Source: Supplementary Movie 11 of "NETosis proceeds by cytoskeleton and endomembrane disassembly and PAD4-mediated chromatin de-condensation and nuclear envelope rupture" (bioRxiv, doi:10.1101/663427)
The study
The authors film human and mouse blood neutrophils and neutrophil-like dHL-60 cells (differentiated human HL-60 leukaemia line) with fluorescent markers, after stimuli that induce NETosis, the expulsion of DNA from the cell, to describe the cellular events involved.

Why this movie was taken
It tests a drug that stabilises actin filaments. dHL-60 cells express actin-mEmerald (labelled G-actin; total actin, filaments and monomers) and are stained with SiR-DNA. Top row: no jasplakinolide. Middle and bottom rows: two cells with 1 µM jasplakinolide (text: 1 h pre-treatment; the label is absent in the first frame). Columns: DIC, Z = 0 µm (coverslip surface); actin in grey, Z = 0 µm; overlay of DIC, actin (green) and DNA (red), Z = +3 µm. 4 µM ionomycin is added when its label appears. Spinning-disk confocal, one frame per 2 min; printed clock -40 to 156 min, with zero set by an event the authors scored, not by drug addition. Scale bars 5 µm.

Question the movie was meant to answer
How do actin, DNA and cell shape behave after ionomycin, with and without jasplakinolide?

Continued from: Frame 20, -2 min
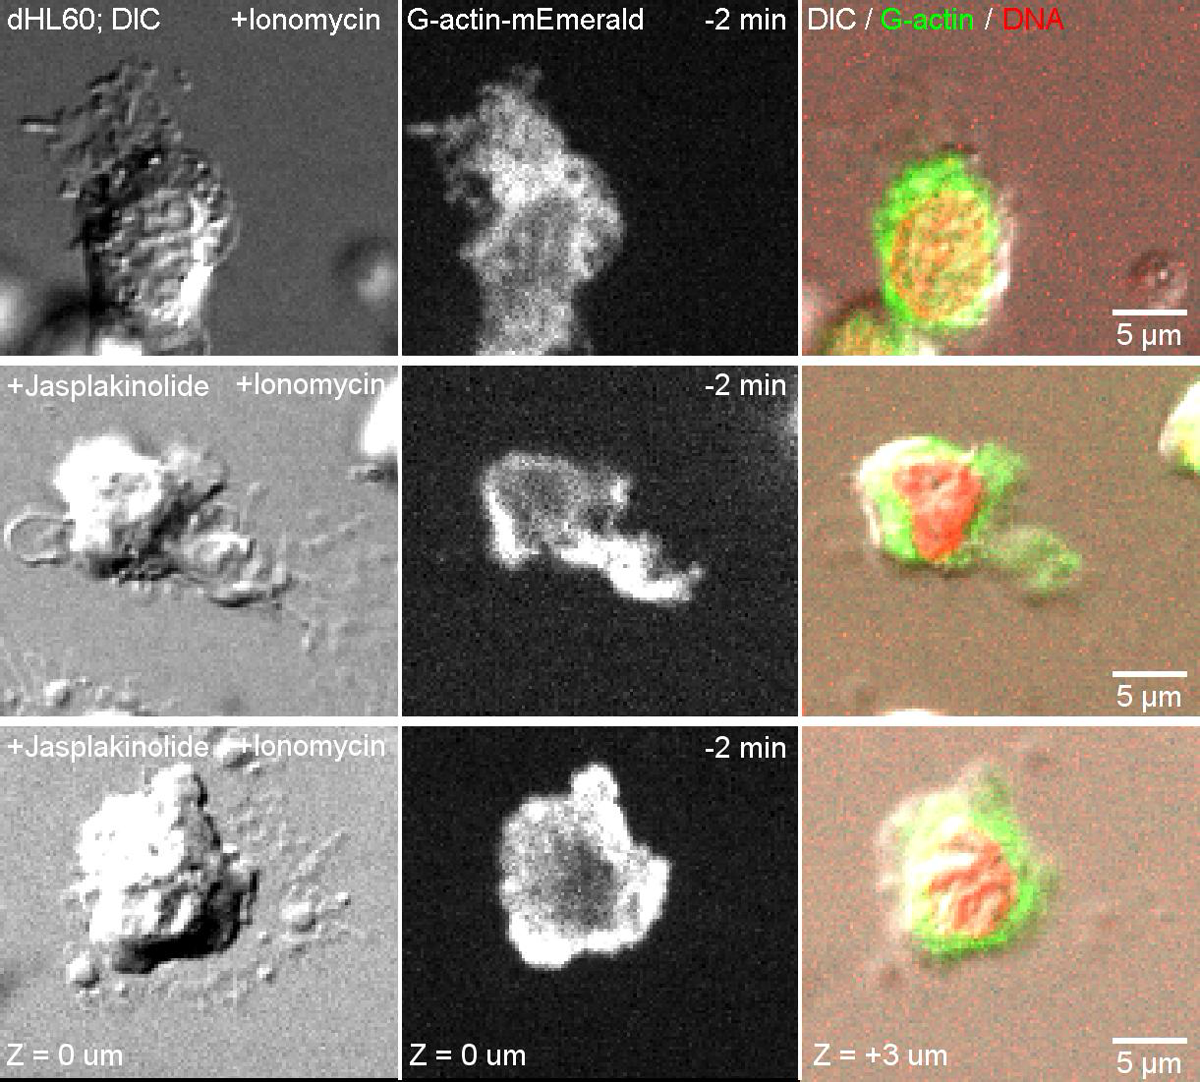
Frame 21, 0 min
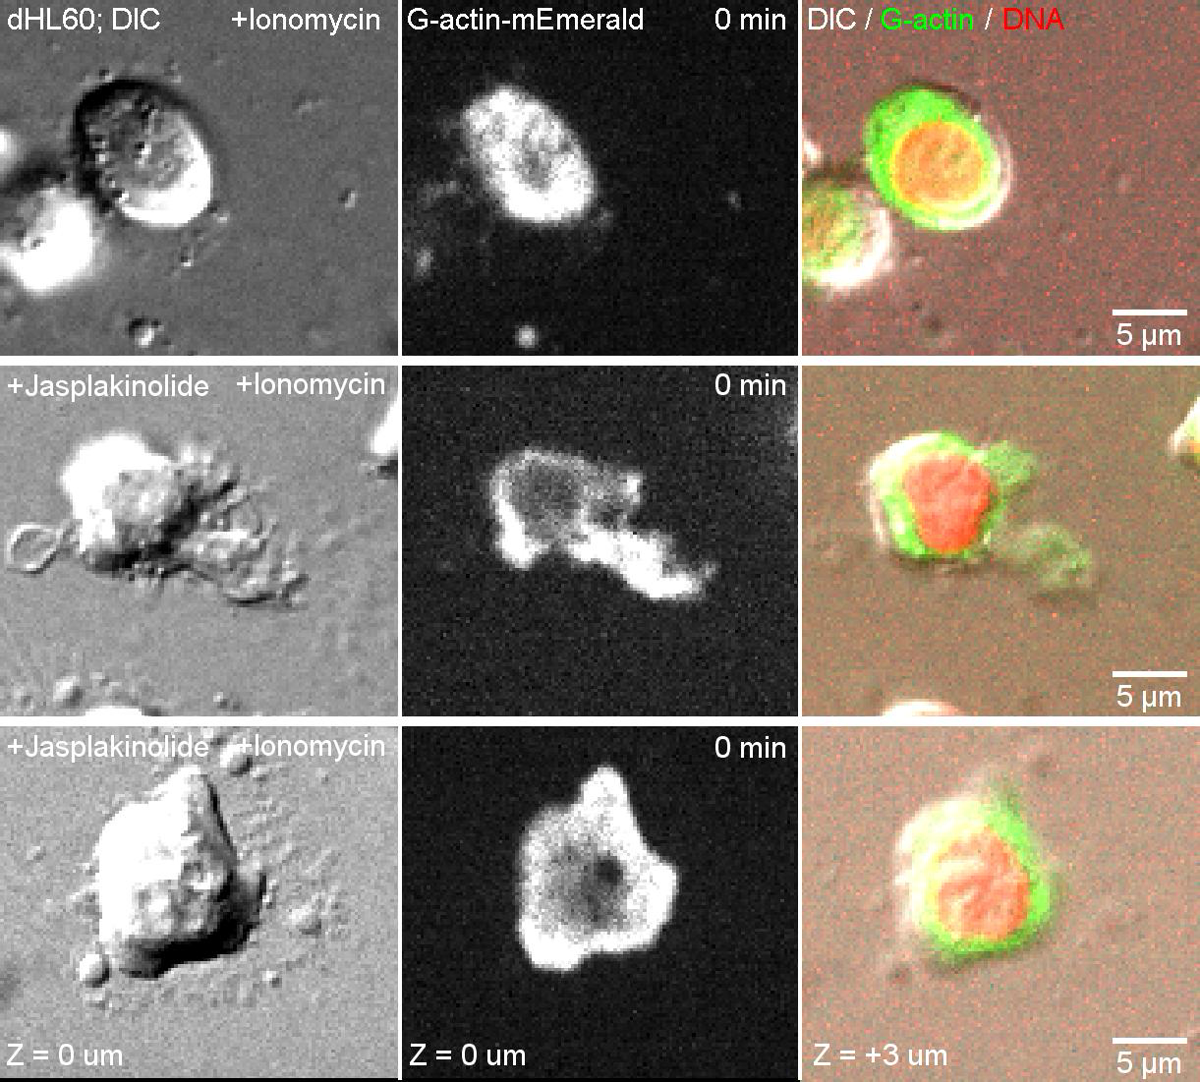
Within two minutes of the ionomycin label appearing, the untreated cell abandons its crawling shape and rounds into a smooth oval, more completely than in its earlier pauses. The frayed sheet is gone. Small round bodies lie on the glass nearby, several carrying actin-mEmerald, so they are probably shed microvesicles with some torn retraction fibres; the clock's zero probably marks this shedding, which the authors use as time zero elsewhere (PMC7502743). Calcium-driven myosin contraction and loss of adhesion could both round the cell. The basal actin is bright over less than half its former footprint and no longer banked at any edge, which fits filament disassembly, but the probe marks both monomers and filaments and a compact body concentrates both. At +3 µm the nucleus is round and smooth-edged inside a thick actin-rich layer, with DNA still confined.

The treated cells round less at this moment. The middle cell keeps its rim and process, while the bottom cell smooths its outline and draws one side into a blunt peak, so its stabilised network can still deform; vesicles persist around it. Their nuclei respond at once: the DNA cross-section grows from about 27 to 32 µm² in the middle cell and from 25 to 32 µm² in the bottom cell since -2 min, losing its folds. This is probably nuclear rounding, though a small focus change could contribute.

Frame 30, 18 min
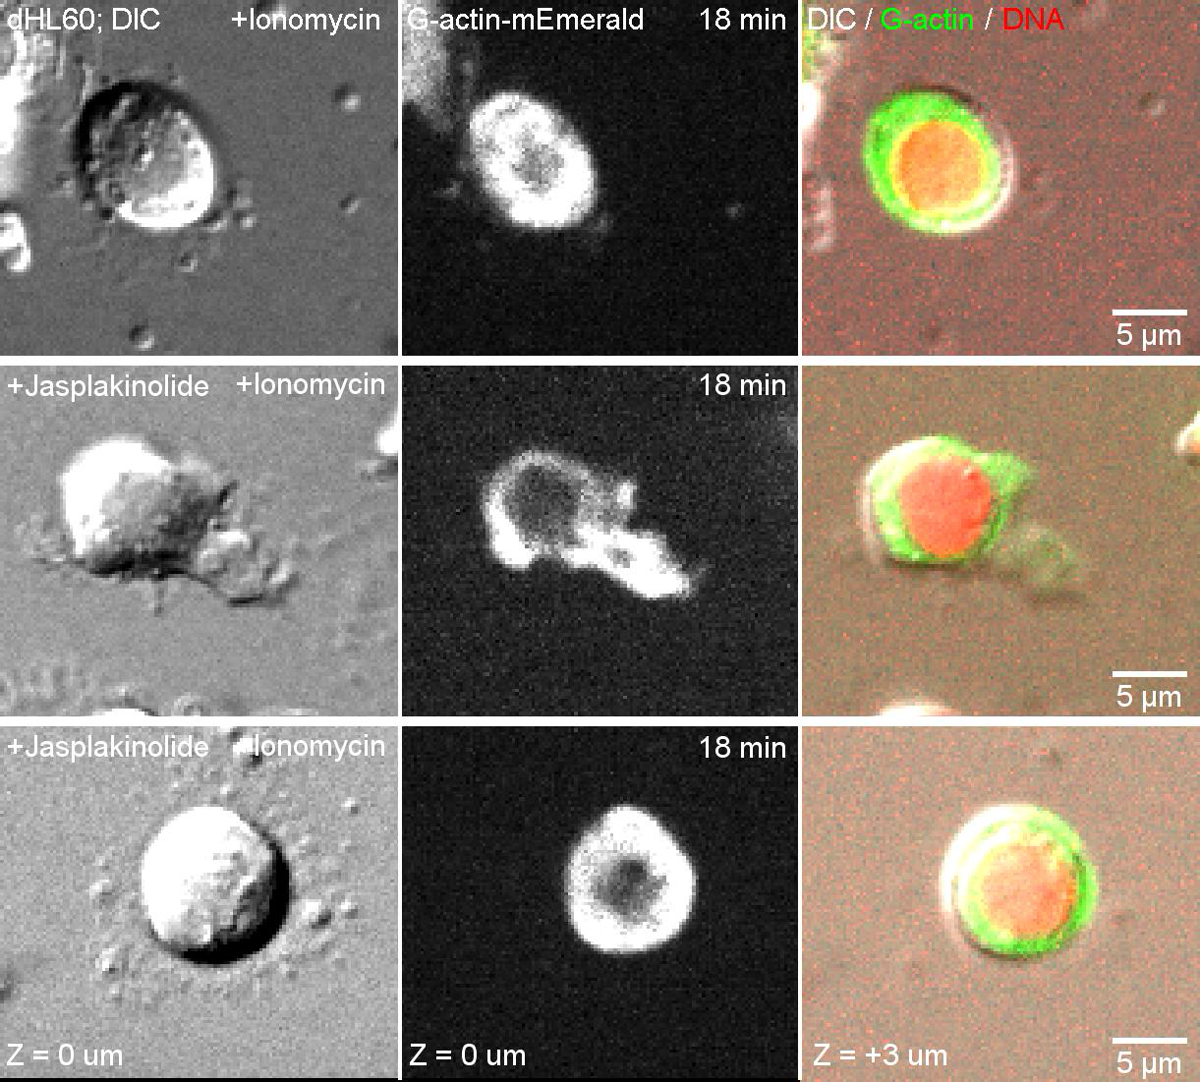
Ionomycin has stopped the untreated cell's crawling cycle. It holds the same smooth oval for 18 minutes, far longer than its earlier pauses, so this rounding now looks like a sustained calcium response. No front re-forms, yet actin-mEmerald remains bright, with a dimmer centre near the glass; front assembly has probably been shut off, but the probe cannot show how much actin is still filamentous. Its DNA cross-section stays near 35 µm², so chromatin is not visibly expanding yet.

The bottom treated cell now rounds fully. It contracts quickly into a smooth teardrop by 4 min, then slowly absorbs its last peak into a near-sphere by 18 min, leaving vesicles and membrane remnants on the glass. Stabilised filaments can thus still be pulled inward, probably by myosin, as adhesion fails. The middle cell rounds only its body; its actin-rich process persists, with a small actin-poor gap opening within it.

DNA in both treated cells finishes becoming rounder and smoother within about 6 min, then holds its size, at about 34 µm² in the middle cell. This is probably nuclear rounding, with or without early decondensation, and it does not need wholesale actin disassembly. DNA stays confined in all three.

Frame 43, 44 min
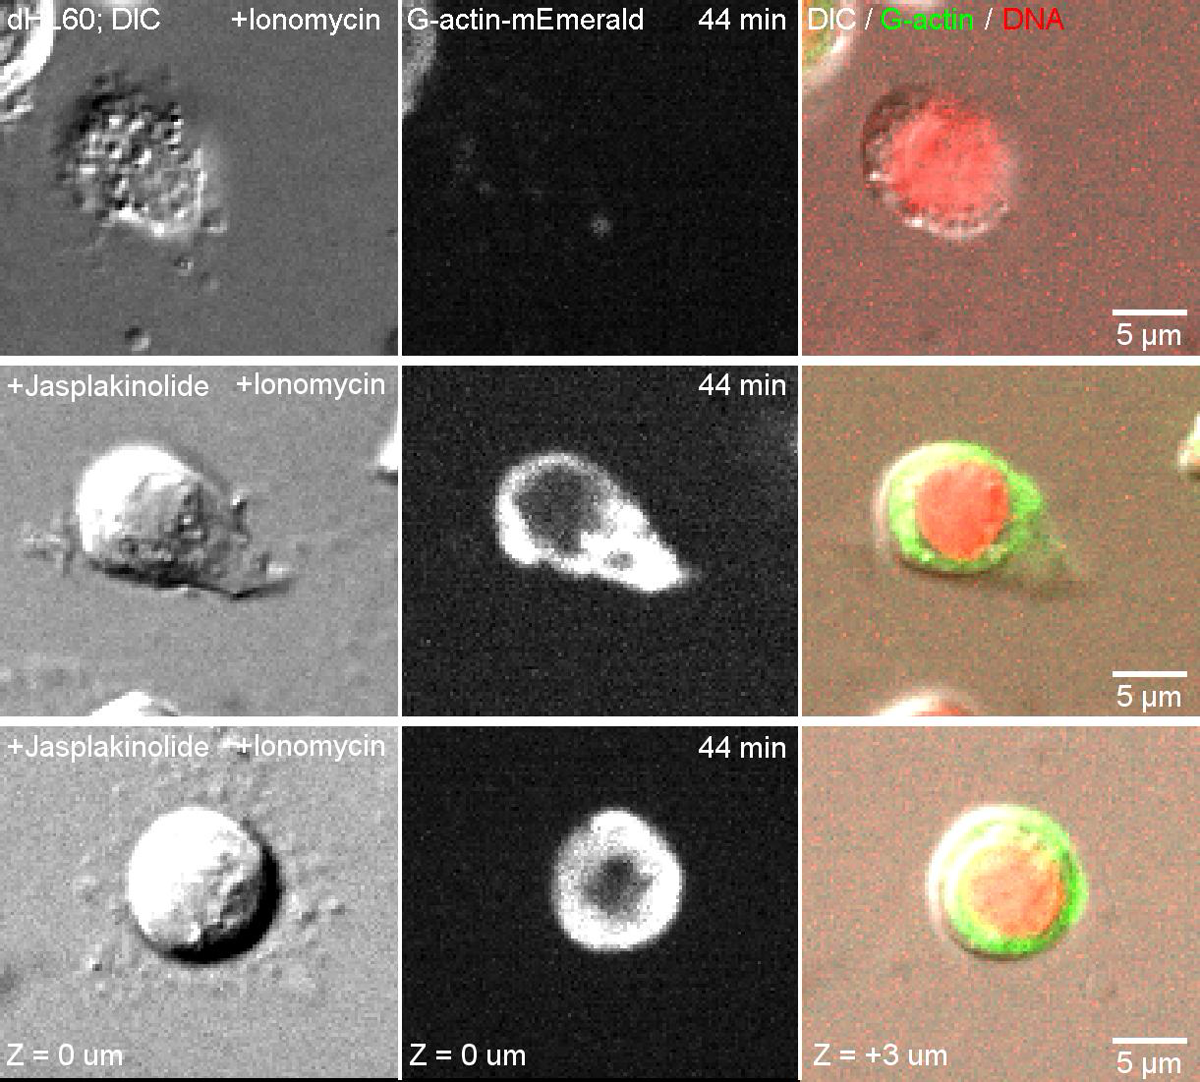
The untreated cell passes from rounding to lysis, its nuclear barrier failing before its plasma membrane. From about 28 min actin-mEmerald rises within the DNA region at +3 µm: at 24 min the nucleus holds about half the signal of the cytoplasm around it, and by 38 to 40 min slightly more. The dim basal centre fills in too. The DNA cross-section stays near 34 µm² until 34 min and widens only then, to 39 µm² at 40 min, so actin entry comes first. Actin monomers or fragments are probably entering through a nuclear envelope that has become leaky, before chromatin swells. Between 40 and 42 min more than 90% of the basal actin signal vanishes, the body becomes low-contrast and granular, and the DNA region jumps to 49 µm², as expected if the plasma membrane opens, soluble actin escapes and chromatin is freed to expand. So complete a loss suggests little anchored filament remained, a point the bright signal alone could not settle. DNA reaches one edge of the remnant, but no extended NET is visible.

Both treated cells keep actin rims and confined DNA, and actin does not enter the middle cell's nucleus. That cell still contracts slowly, merging body and process into a teardrop by 44 min. Stabilised actin may be blocking or delaying the later steps, though so few cells cannot establish that.

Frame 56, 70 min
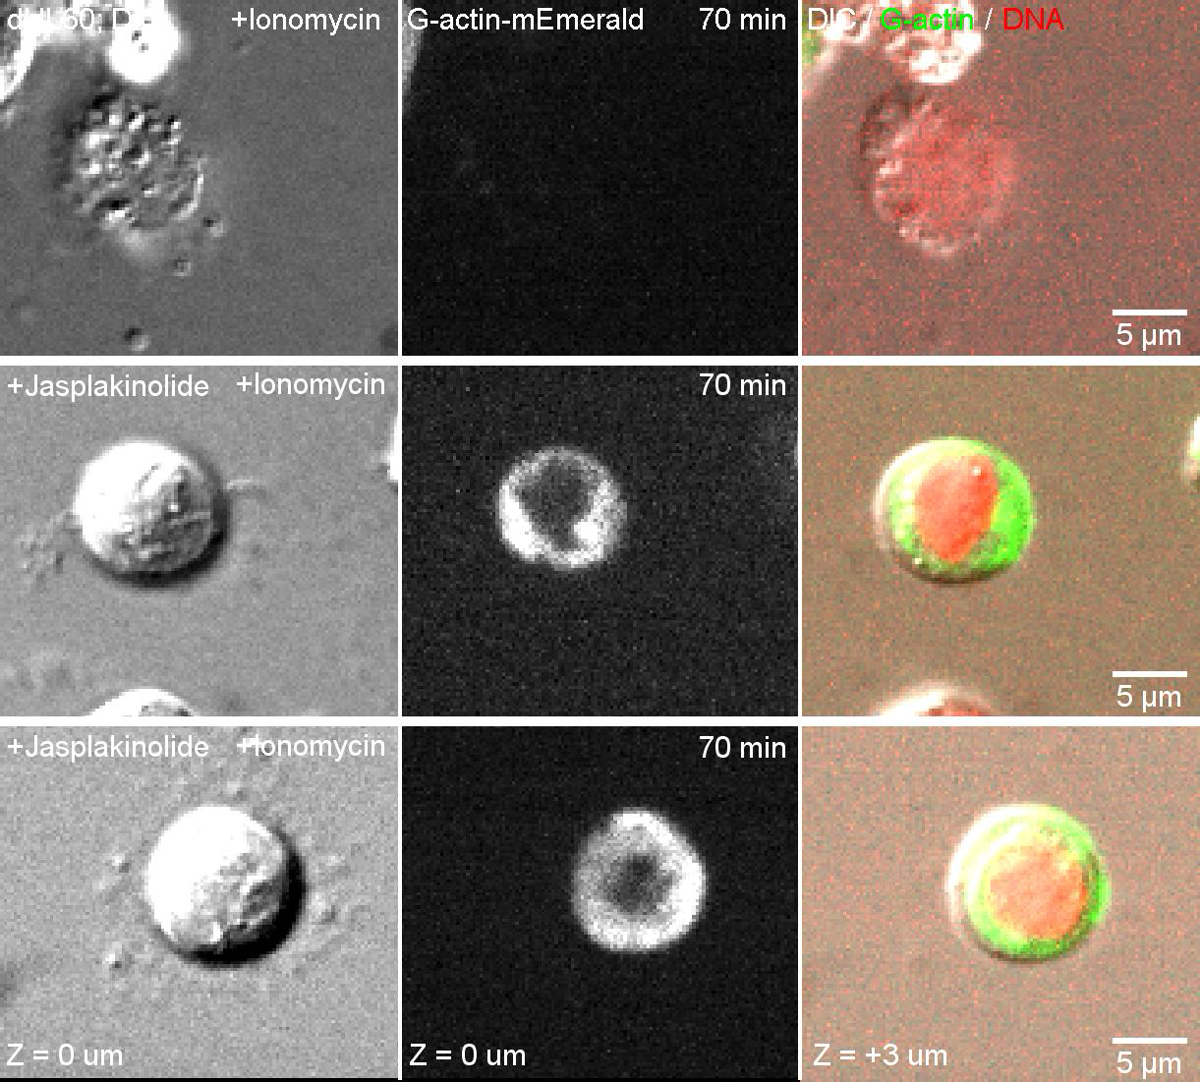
The untreated cell's chromatin moves out of the remnant, while both jasplakinolide-treated cells hold DNA behind intact barriers. In the remnant, the DNA signal dims at its centre by more than a third between 42 and 70 min but roughly triples 5 to 6 µm out, and the total within 7 µm falls only about a fifth. The fading is therefore mostly spreading: decondensing chromatin is probably diluting and seeping through the open plasma membrane. It forms a haze past the granular debris on one side, which is modest extracellular DNA release rather than a far-reaching NET. Actin-mEmerald does not return.

The middle treated cell finishes rounding: its process shortens slowly until 52 min, then is pulled in by 56 min, leaving one thin retraction fibre. Myosin probably pulled until the last adhesion gave way. The absorbed actin now forms a thick mass beside the nucleus, which changes from round to an oval wedge, its cross-section shrinking from about 34 to 30 µm², probably squeezed by that stiff network. The sharp DNA edge and actin-poor nuclear region suggest the envelope still excludes actin.

The bottom cell stays rounded with its actin rim, so the block or delay persists.

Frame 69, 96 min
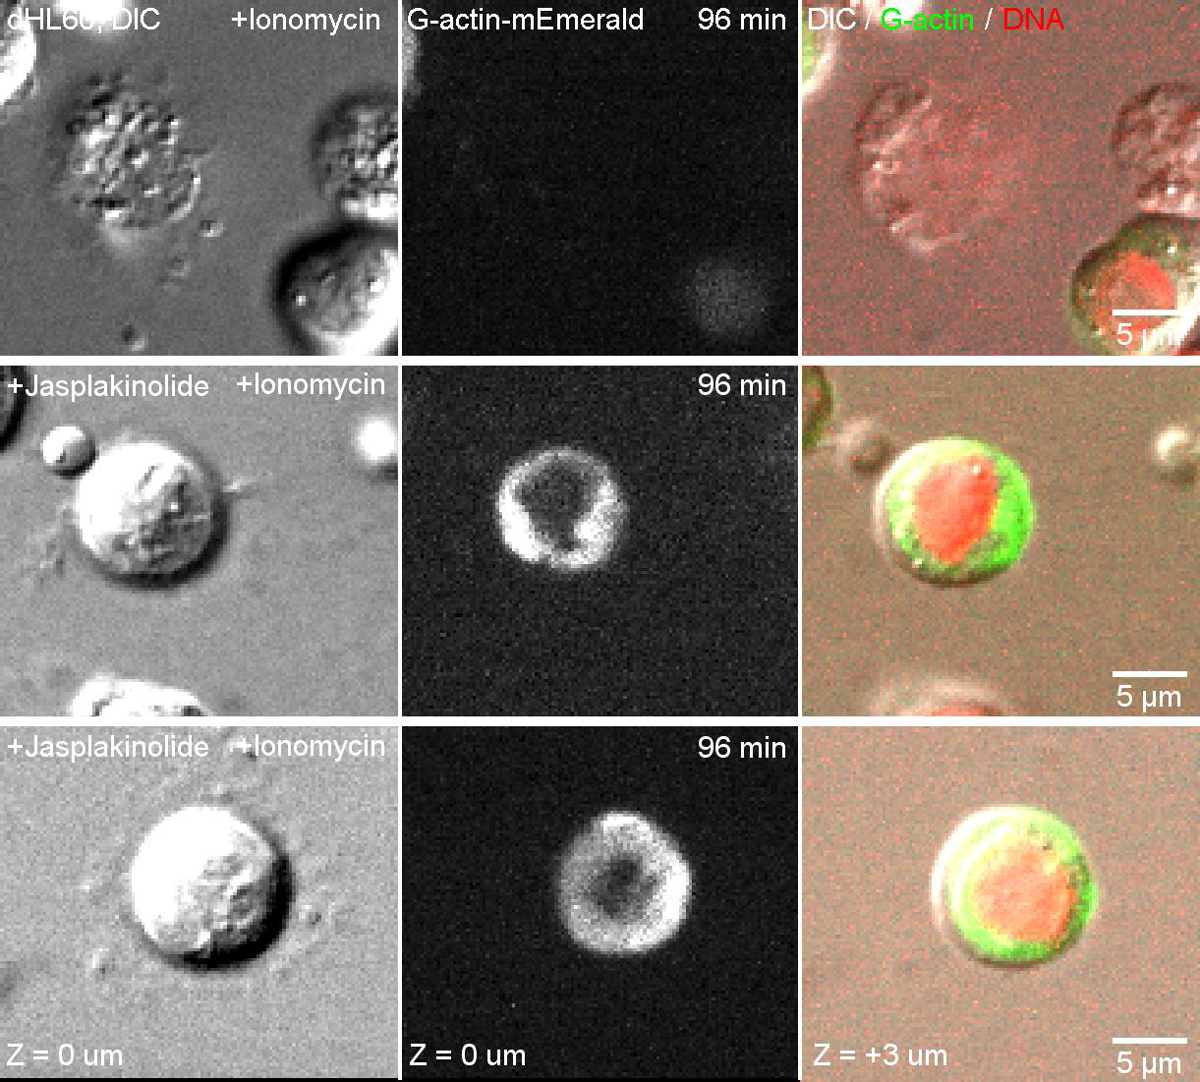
The two jasplakinolide-treated cells remain stalled short of rupture, while the untreated cell's released chromatin keeps thinning out. In the untreated remnant, the DNA signal fades gradually from a broad disc to a faint haze reaching beyond the granular debris, with no abrupt burst. Chromatin is probably still loosening and dispersing, although bleaching could produce some of this fading. The debris stays on the glass, so organelles or granules probably remain trapped there after soluble actin has gone.

Both treated cells keep actin-mEmerald rims, actin-poor nuclear regions and bounded DNA. The middle cell's nucleus stays wedge-shaped, so its deformation has stabilised. The small sphere now beside that cell probably drifted in, since nothing is seen budding off.

Two neighbours arrive beside the untreated remnant: one rough and apparently actin-negative, the other with faint actin and compact DNA. Cells without jasplakinolide can therefore also remain unruptured this late, which weakens any conclusion about the drug drawn from these three cells alone.

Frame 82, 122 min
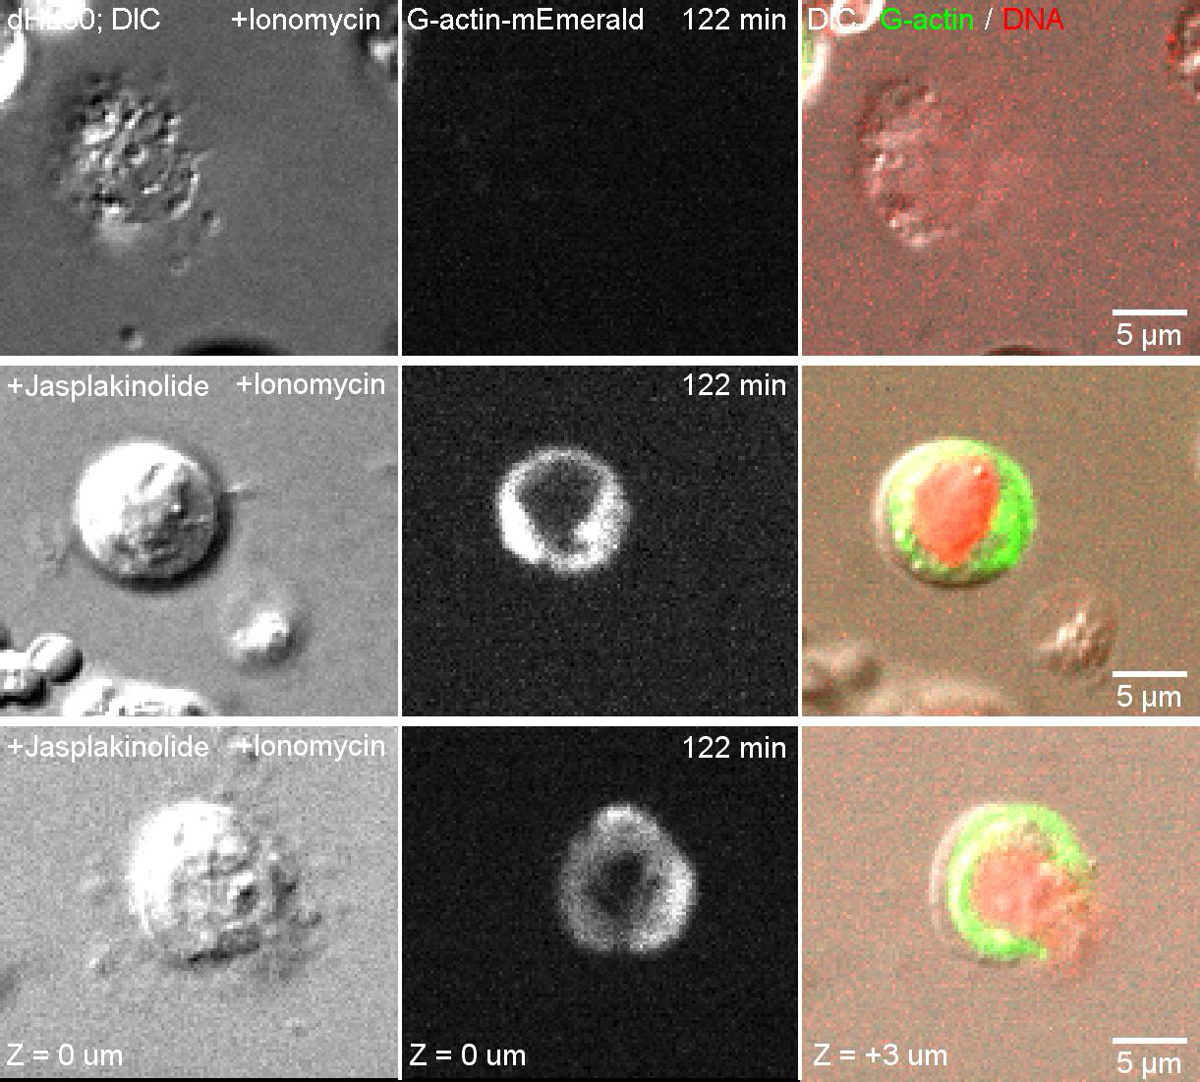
The bottom jasplakinolide-treated cell finally ruptures, so stabilised actin did not block lysis in this cell as I had suggested it might. It is intact at 100 min. By 102 min its DIC relief has collapsed into low-contrast, granular material, as expected when the plasma membrane opens and soluble contents escape. At +3 µm the actin-mEmerald ring has become a crescent, and DNA spills through its opening, so the nuclear envelope must also have failed.

Unlike the untreated cell, this one loses only about a quarter of its basal actin signal at lysis. The lost part is probably free monomer, and the three quarters left behind are probably locked filaments. After the abrupt break, DNA keeps creeping out: the share beyond the crescent's outline grows from about a tenth at 102 min to a fifth by 122 min, reaching 2 to 3 µm. Most stays cupped inside. The remaining network is probably a physical cage that restricts chromatin to one exit, although incomplete decondensation could also hold it back. Rupture comes an hour after the untreated cell's, suggesting delay, but on single cells.

The middle cell stays intact, its DNA wedge unchanged, and the untreated cell's chromatin haze keeps fading.

